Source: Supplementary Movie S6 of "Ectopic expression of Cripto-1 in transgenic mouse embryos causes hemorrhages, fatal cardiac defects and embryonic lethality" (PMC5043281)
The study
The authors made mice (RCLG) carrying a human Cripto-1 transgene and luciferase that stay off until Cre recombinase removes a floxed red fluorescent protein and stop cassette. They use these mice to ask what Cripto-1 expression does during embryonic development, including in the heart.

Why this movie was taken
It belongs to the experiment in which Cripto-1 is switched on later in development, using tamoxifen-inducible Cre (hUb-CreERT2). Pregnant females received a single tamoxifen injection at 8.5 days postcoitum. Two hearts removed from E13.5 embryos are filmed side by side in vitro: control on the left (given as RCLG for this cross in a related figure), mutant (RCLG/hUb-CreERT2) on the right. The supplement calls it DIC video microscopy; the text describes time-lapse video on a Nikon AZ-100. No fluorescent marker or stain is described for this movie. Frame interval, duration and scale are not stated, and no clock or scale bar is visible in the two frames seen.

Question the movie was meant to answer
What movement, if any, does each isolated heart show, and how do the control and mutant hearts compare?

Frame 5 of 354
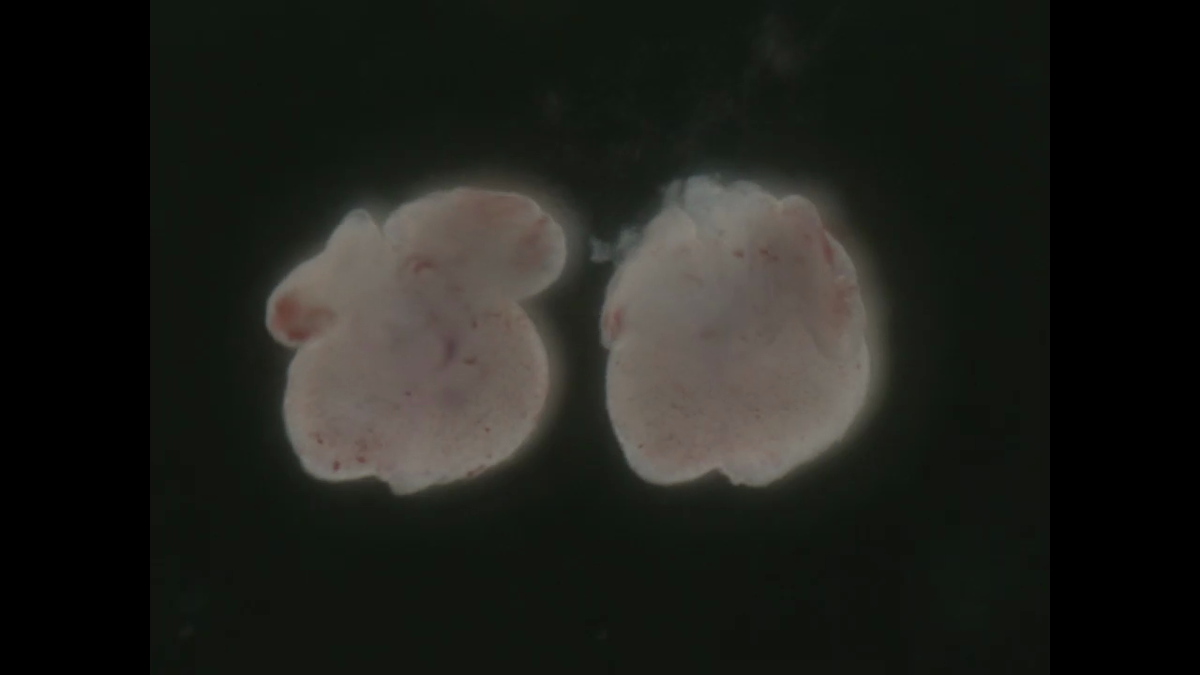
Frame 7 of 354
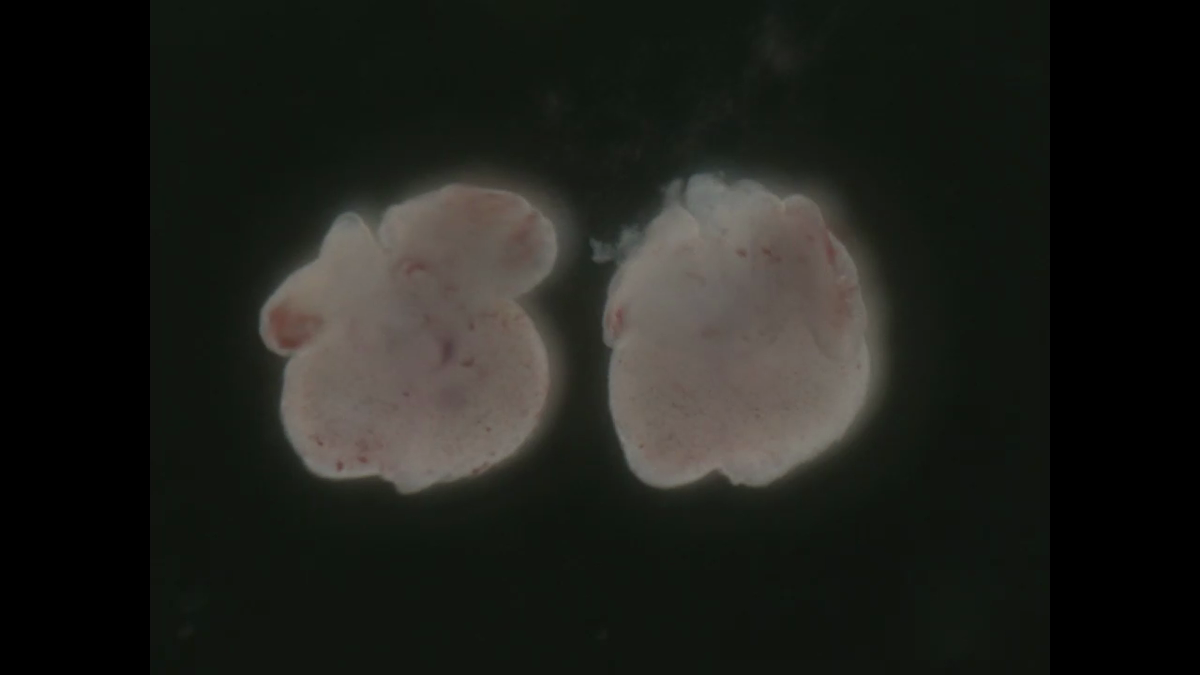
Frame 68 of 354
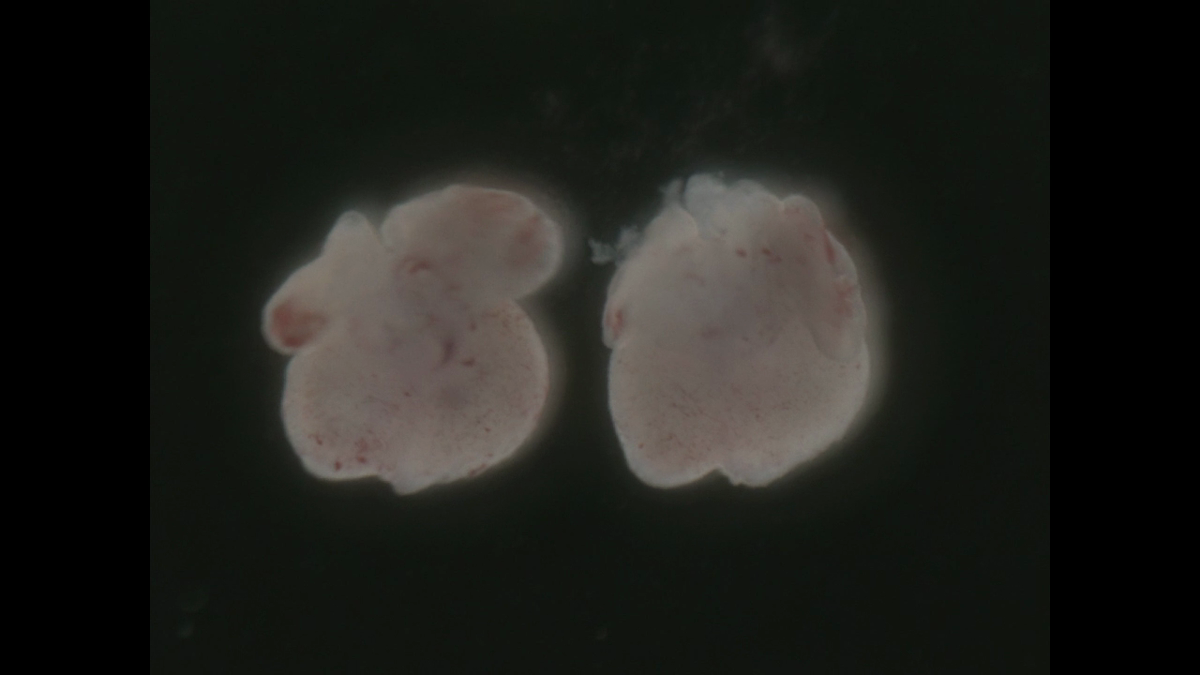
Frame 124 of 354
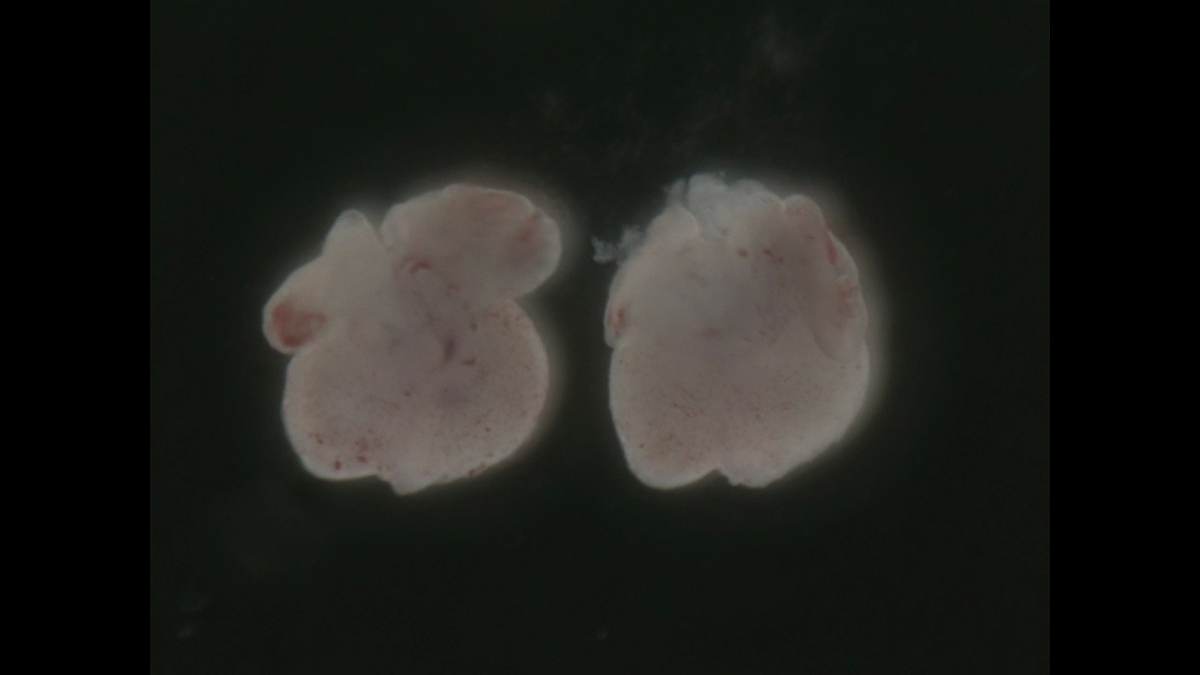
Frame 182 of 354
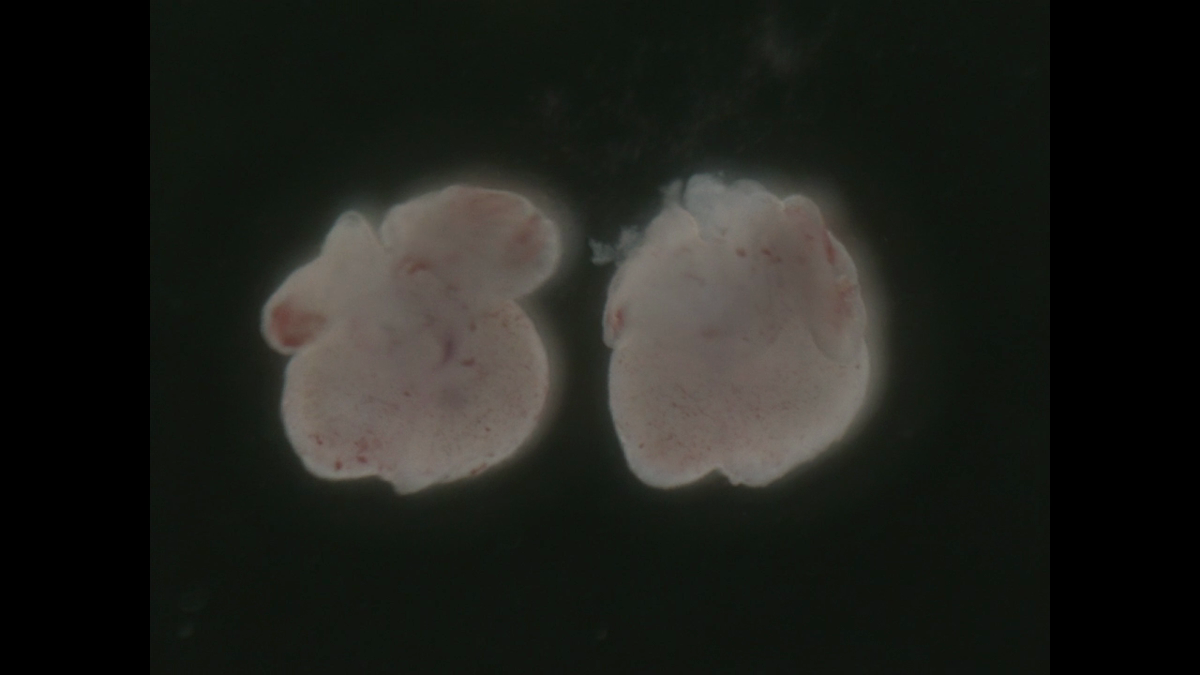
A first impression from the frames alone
Mutant beats half as often as control ventricles with similar visible ventricular excursion. The notes count 27 mutant contractions against 54 control strokes, with comparable movement of ventricular wall and apex. The visible difference is therefore in rhythm more than in contraction. This is notable because the mutant ventricles still shorten as a unit, so impulse generation or conduction would be the place to look first. The transgene, developmental delay, dissection injury to the venous inlet and medium could each slow a heart, and there is one heart per genotype.

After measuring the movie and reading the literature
"Barely beating" mutant heart beats slowly but clearly
In this movie the one Cripto-1 mutant heart, which the paper says barely beats, gives 27 clear contractions against the control's 54, of broadly similar size, with no separate atrial movement seen before them.

What could not be tested comes first. There is one heart per genotype, no clock, no temperature, no electrical signal and no Cre reporter, so neither the cause of the slow beat nor its pacemaker can be settled here.

The first reader's count holds. Tracking the ventricular outline gives 27 contractions in the mutant and 54 in the control over 354 frames. The mutant's beats are plain. Its outline moves by a median 1.10% of heart diameter against 1.04%, with similar strain and duration. They are not identical: the mutant's sampled apex moves about a quarter less, and its ventricle twists about half as much. Its beats are its own, unrelated in time to the control's.

The paper says of this movie that the control beats regularly and the mutant's heartbeat is "barely detectable", and infers failed contractility. The same measurement finds the mutant heart essentially still in five of five other movies, including S7, this cross a day later. So one of six mutant hearts beats, and the paper's wording fails for that one. Nor is this control regular: in six early pauses the atria move and the ventricles do not follow, as in intermittent atrioventricular block, and later pauses have long stretches without atrial movement.

Timing sharpens the interpretation. In the control the atria move two frames before the ventricles. In the mutant nothing moves then; atrial and ventricular regions start together and the atria stay quiet between beats. A slow rhythm from below the usual pacemaker fits, but so does an atrium that conducts without visibly contracting. The mutant atria are folded and partly hidden.

Against a Cripto-1 cause: the pacemaker region lies where hearts are cut, the control beside it drops beats, and control traces in S1 and S3 go flat before those movies end. Low oxygen alone slows isolated E12.5 hearts by 27%. In its favour, the paper reports lower Nkx2.5, GATA4 and NCX1 in mutant hearts, and Nkx2-5 is tied to conduction. Mosaic Cre switching might explain why this heart beats at all; untested.

Slow embryonic hearts are well known. What remains is narrow: one late-induced E13.5 mutant heart contracts clearly at half its control's rate, contrary to the paper's account of this movie, and the E14.5 myofibril images do not bear on it. Fig. S20 and Fig. 6 were not viewed as images. Deciding test: calcium or voltage mapping of atria and ventricles in several masked littermate pairs, with rate in the intact embryo.

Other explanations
1. Dissection damage or decline after removal. FOR: the sinus region sits where the heart is cut and the mutant inflow looks ragged; the S6 control shows dropped beats and pauses; the S1 control trace goes flat from about frame 80 and S3 from about frame 68; low oxygen alone slows isolated E12.5 hearts by 27% (PMC3229565). AGAINST: both hearts share a dish, and the mutant is slower from the first frames. About 0.5; can coexist with the best explanation.
2. Transgene effect on pacemaker or conduction tissue. FOR: reduced Nkx2.5, GATA4 and NCX1 in mutant hearts (text); Nkx2-5 tied to AV conduction (review). AGAINST: n = 1, nothing electrical, and 5 of 5 other mutant hearts show standstill, not slow rhythm. About 0.3.
3. Incomplete Cre switching leaving a milder heart. FOR: it beats while the other five do not. AGAINST: no reporter; untested. About 0.4 as the reason it beats at all.
4. Motion transmitted from the control: excluded.
5. Aliasing or repeated frames: waveforms span several frames, none duplicated. Uneven capture is possible around frames 45-54, where both hearts look fast, but cannot make a two-fold difference inside the same frames.
6. Hearts mislabelled left/right: cannot be tested. About 0.03.

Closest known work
Nearest opened paper: PMC5043281 itself, same movie, reports near absence of beating and no rhythm analysis.
Nearest independent paper opened: PMC3229565 (passages): isolated E12.5 mouse hearts beat about 124 per minute and hypoxia slows them 27%. Same preparation; no transgene, no atrial/ventricular timing in the passages read.
PMC4679406 (opened, passages): review; loss of Isl1 gives bradycardia, Tbx3 loss gives sinus and AV conduction disease, Nkx2-5 tied to AV conduction. Same kind of phenotype, other genes.
PMC10652039 (opened, passages): Ebf1-null; E13.5 growth defects, ventricular conduction disease. Other gene and block type.
PMC10419258 (opened, passages): cites the source; does not revisit heartbeat in the passages seen.
PMC6331446 (opened; no match for rate, block or escape terms).
Abstract only: PMC3597335 (Shox2/Isl1 bradycardia), PMC4335124 (zebrafish DLST: slow rate with normal AV conduction and contraction).
Left as new: only that this movie contradicts the paper's description of both its hearts.

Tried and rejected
Rejected: motion transmitted between hearts; duplicated frames; locking of mutant to control beats (phase concentration 0.19); small image size as the reason S1-S4 mutants look still (S6 shrunk to 320 px wide still gives the mutant 0.90% against 0-0.01% in S1-S4). That last test did not re-create the S1-S4 compression, which leaves many frames nearly unchanged, so very small beats there could be hidden. A separate faster mutant atrial rhythm was looked for and not seen. S7 mutant: 0.27% median outline movement and no spectral peak near the control's 9-10 frame beat; a tiny beat below that is not excluded. Beats per minute cannot be computed. Jumps in the control right-atrium trace are edge failures and not used.

